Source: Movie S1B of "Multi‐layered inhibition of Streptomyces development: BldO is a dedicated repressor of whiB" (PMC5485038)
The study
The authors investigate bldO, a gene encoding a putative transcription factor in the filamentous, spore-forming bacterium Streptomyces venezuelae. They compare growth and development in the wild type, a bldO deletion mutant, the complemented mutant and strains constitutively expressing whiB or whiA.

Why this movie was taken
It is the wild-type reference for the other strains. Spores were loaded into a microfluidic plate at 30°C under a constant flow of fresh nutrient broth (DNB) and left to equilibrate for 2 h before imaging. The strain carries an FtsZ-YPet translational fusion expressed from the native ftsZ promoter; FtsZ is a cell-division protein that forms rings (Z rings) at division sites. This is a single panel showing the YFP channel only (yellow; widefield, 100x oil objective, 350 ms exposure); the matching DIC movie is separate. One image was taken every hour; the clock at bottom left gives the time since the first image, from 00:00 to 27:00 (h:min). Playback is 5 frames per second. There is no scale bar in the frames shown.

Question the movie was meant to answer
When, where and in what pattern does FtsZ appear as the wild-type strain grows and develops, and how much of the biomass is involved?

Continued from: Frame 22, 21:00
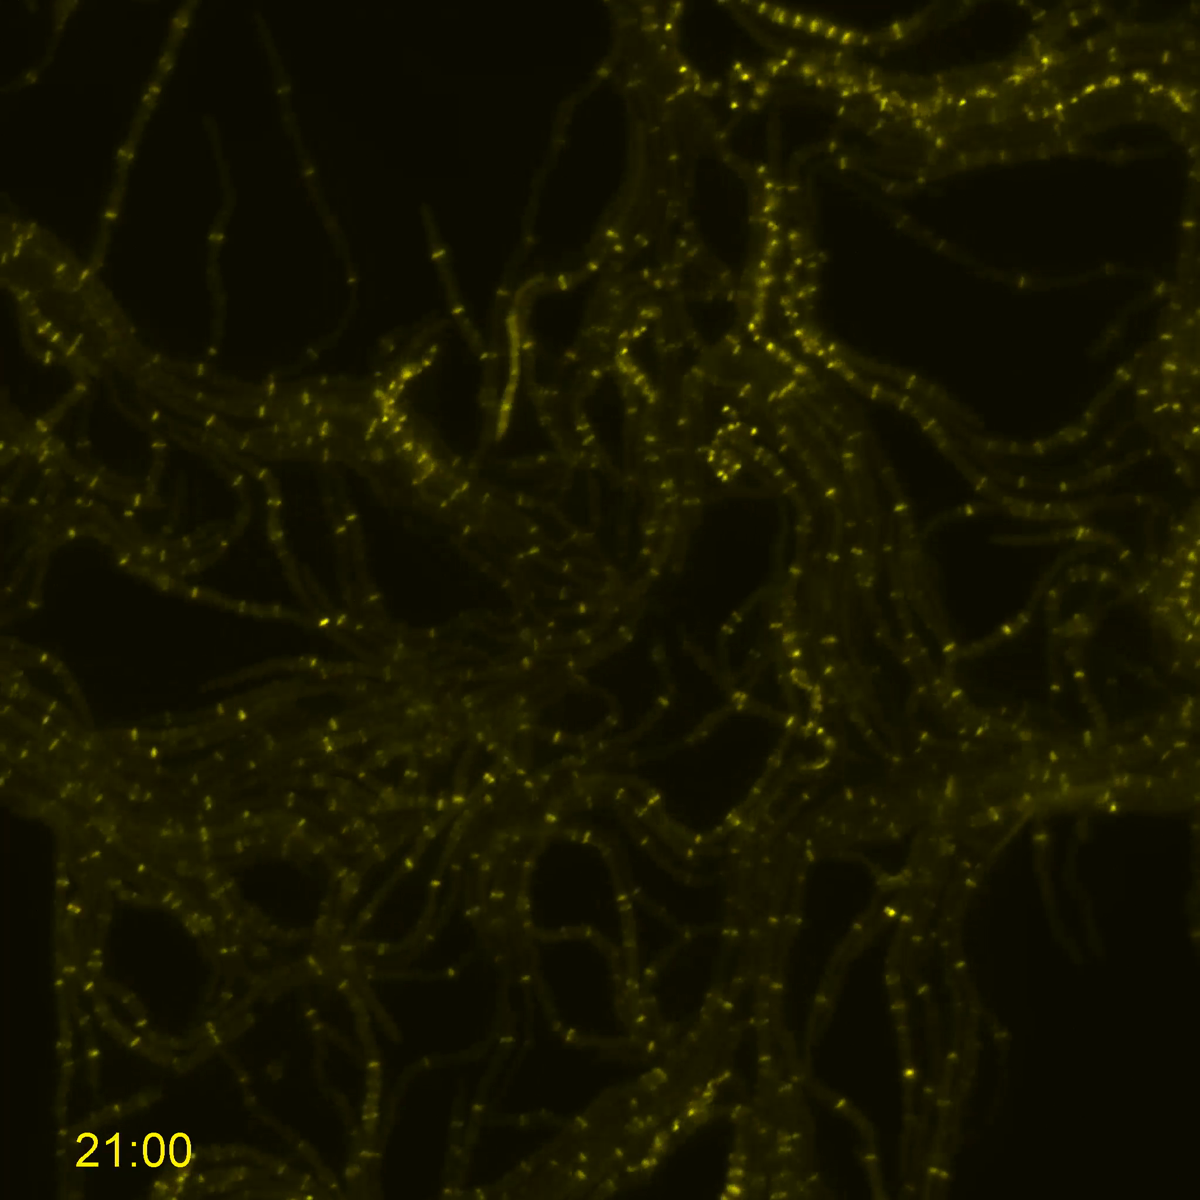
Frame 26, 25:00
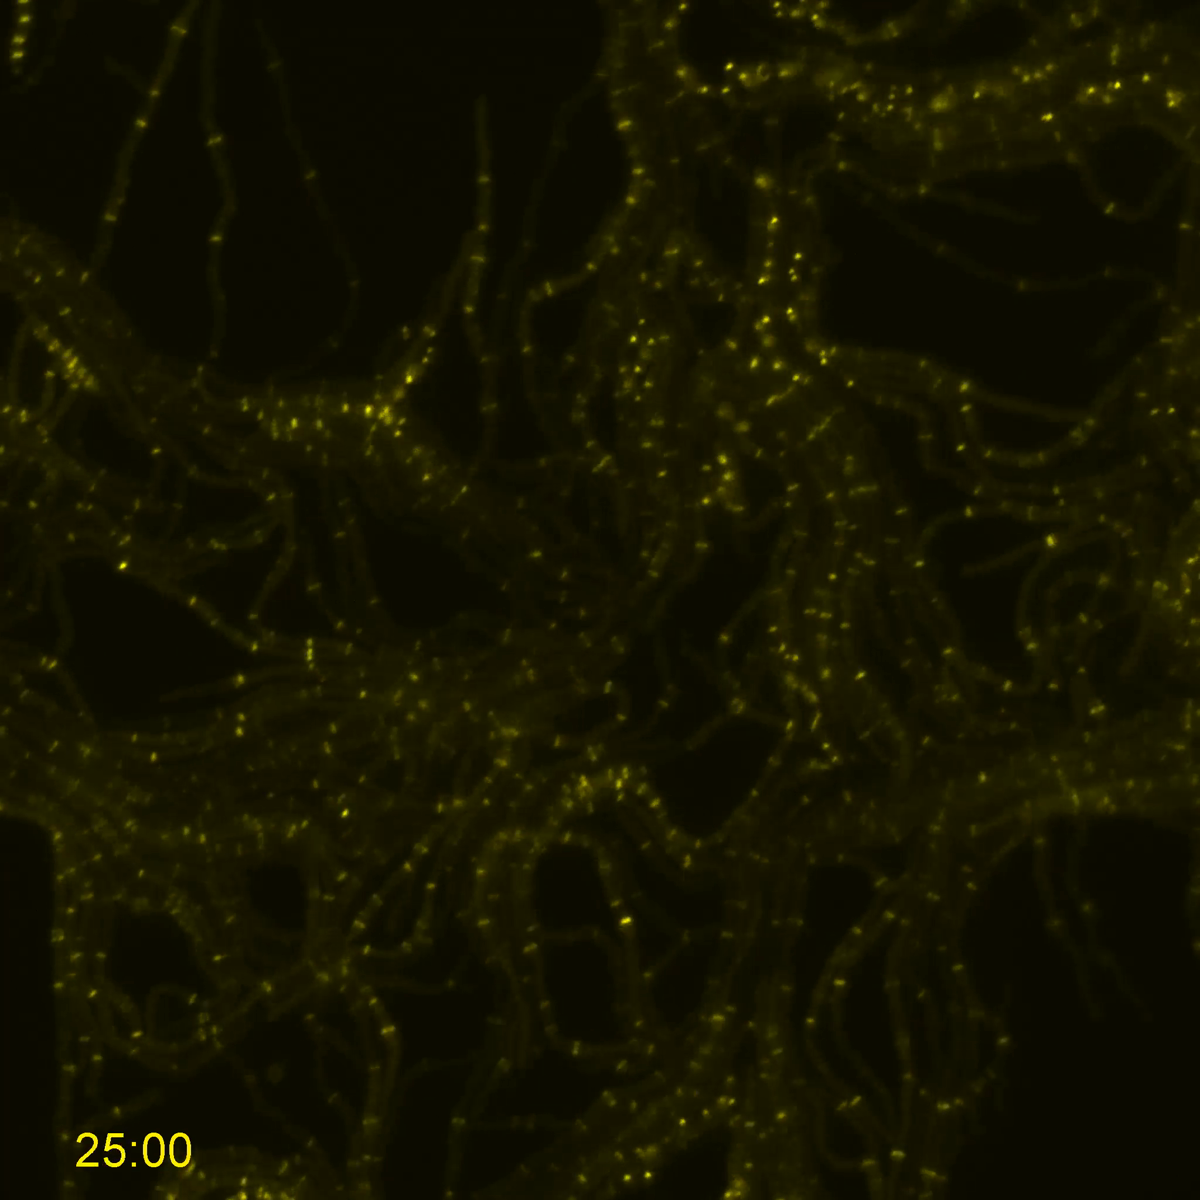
Sporulation is continuing as a staggered turnover: older ladders are being lost while a few hyphae start new ones. Along the upper edge, the FtsZ-YPet ladder is regular at 21:00, crowds and blurs at 22:00, and is broken into separate dots by 23:00, where the matching DIC movie now shows a twisted chain of short bodies. Rings in the upper stem also give way to separate dots, and the looped hypha's cluster dwindles to a few compact spots, consistent with FtsZ disassembling or being degraded as septation ends. Close-spaced rings meanwhile appear on the arch below the centre by 25:00, in the left-hand bundle and at the upper left corner, though bundling obscures single hyphae in the first two.

The evenly glowing hypha left of the upper stem has most likely lysed. It is still bright at 22:00 and dark by 23:00, and over the same hour its DIC contrast drops, leaving a faint ghost in the same place; the dim, sparsely ringed hypha now seen there is its neighbour. Loss of cell contents explains both changes, whereas displacement or FtsZ degradation alone would not leave a ghost. A hypha can therefore start a ladder and die before making spores.

Free tips along the upper left keep extending, and most biomass still carries sparse rings, so vegetative growth and sporulation coexist.

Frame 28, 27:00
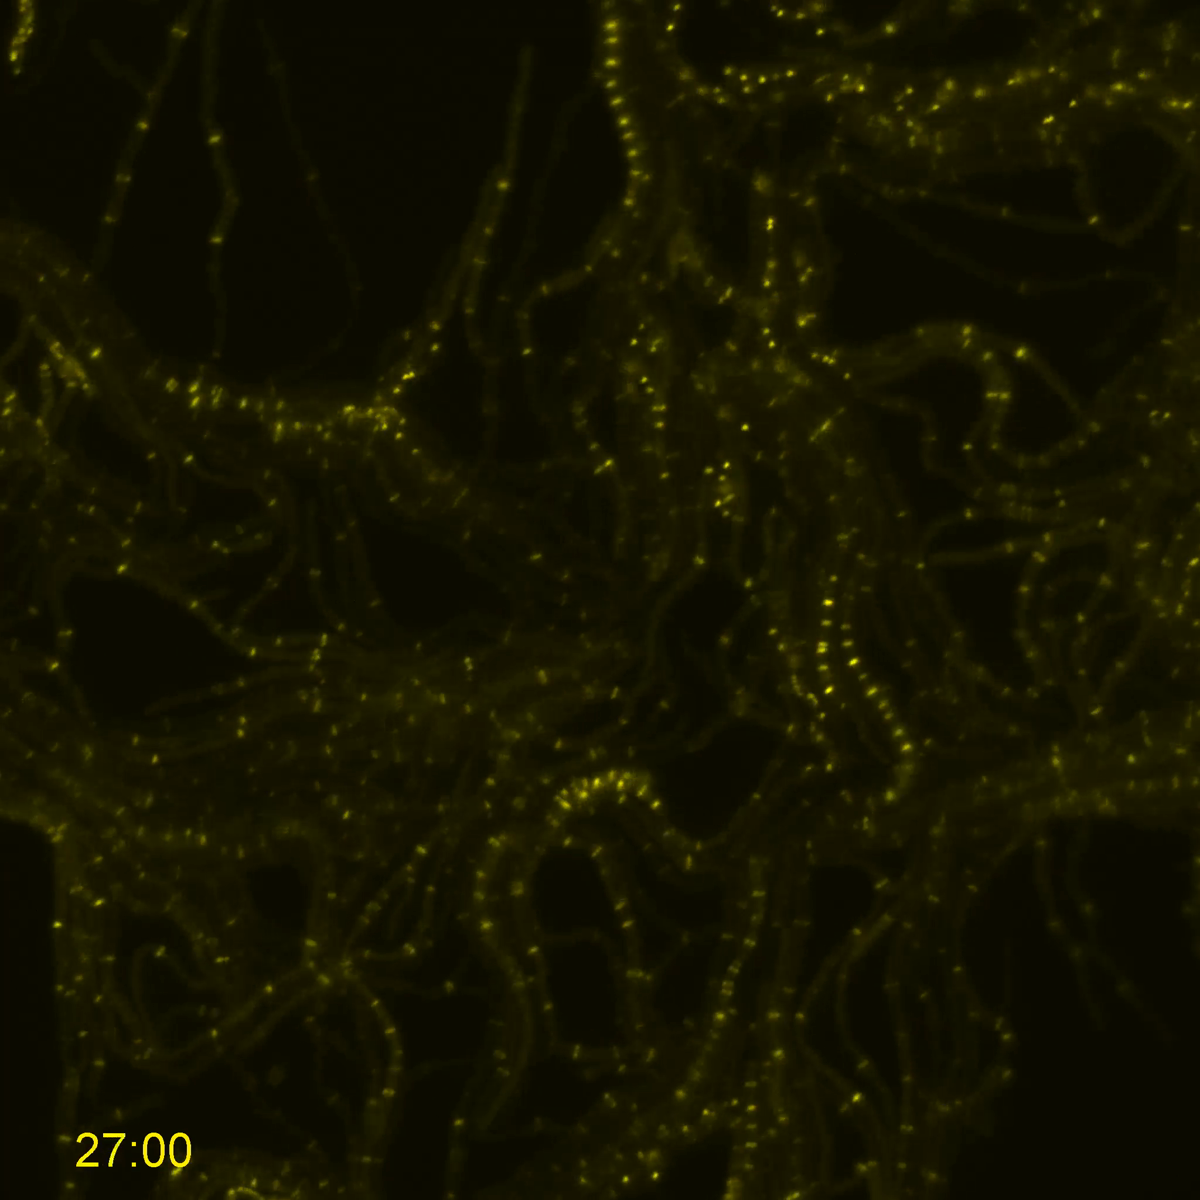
Sporulation is still being started afresh in individual hyphae when the recording ends. Two neighbouring hyphae in the bundle below the centre-right have only scattered rings at 25:00, but by 26:00 they carry faint, close-spaced FtsZ-YPet ladders that become bright and regular by 27:00. A hypha beside the upper stem follows the same course, and the arch below the centre sharpens into a clear ladder. This one-to-two-hour build-up matches the first ladder at 13:00-14:00, so the switch looks equally fast in old and young mycelium. It probably reflects a surge of ftsZ expression under WhiA/WhiB, though increased FtsZ assembly could contribute.

Meanwhile the upper-left-corner ladder loses its regularity, the upper-edge remnants stay as separate dots, and one free tip near the left-hand bundle still extends. The wild type therefore uses FtsZ sparsely throughout its vegetative biomass and in dense, transient ladders in only a minority of hyphae at any moment. No culture-wide wave appears, perhaps because the constant fresh broth sustains growth.

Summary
*Streptomyces venezuelae* uses one division protein, FtsZ, in two ways: sparse rings build cross-walls in growing hyphae, and dense ladders divide sporulating hyphae into spores. At 00:00 the spores carried only compact foci. Germ tubes emerged from the central group at 04:00-05:00, and by 07:00-08:00 its hyphae held a few solitary FtsZ-YPet rings. These rings kept their places as tips extended, consistent with tip growth. By 12:00 branching had produced a network with well over a hundred rings, mostly well separated along each hypha.

The first ladder appeared faintly at 13:00 and was bright and regular at 14:00. Others followed hypha by hypha through 27:00. Ladders typically built up in one to two hours, then broke into compact foci about two to four hours later. The matching DIC movie shows the first ladder's hypha as a chain of short, rounded bodies by 17:00, so ring loss accompanies division into spores. Work elsewhere implicates WhiA and WhiB in raising ftsZ expression (PMC4850268), but this movie does not show their activity. Vegetative growth continued alongside sporulation to the end.

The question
The movie answers when, where and in what pattern FtsZ appears clearly, and how much biomass is involved only partly. Sparse rings start at 07:00-08:00 and spread through most of the mycelium, as at 12:00, away from the newest tips; some older stretches near the centre later lose their signal (14:00). Ladders start at 13:00-14:00 in individual hyphae; 17:00 shows them bright and regular, 21:00 shows older ones reduced to foci beside new ones, and 27:00 shows fresh ladders still forming. At any moment ladders occupy a minority of hyphae. The cumulative fraction is uncertain because bundles overlap and old ladders fade. Clock times carry some doubt, because the 08:00 and 09:00 images look only minutes apart. Comparison with the mutant needs its own movie.

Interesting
Hyphae sharing the same broth sporulate hours apart, and ladders lie beside sparsely ringed neighbours (17:00, 27:00). Commitment may be set within each hypha or compartment. The asynchrony is clear; its cause is a guess. Reporters for whiA, whiB and ftsZ expression, with a membrane dye marking cross-walls, could show whether a rise in expression precedes each ladder and stops at a cross-wall.

The lower-left spore group never grows out: DIC shows no germ tube through 27:00, while other hyphae grow past it. It could be dormant or dead. Viability staining and many more spores would tell.

An even glow seems to warn of loss rather than of sporulation. One hypha left of the upper stem changes from a ladder (19:00-20:00) to an even glow (21:00) and goes dark by 23:00, leaving a faint ghost in place in DIC, so it most likely lysed. Part of the old central trunk also glows evenly at 12:00 and is almost dark by 14:00, with a sharp edge against a labelled stretch, though its body stays visible; leakage or FtsZ degradation in one compartment could explain that. Imaging every few minutes with a membrane-integrity dye and a second cytoplasmic marker would separate these.

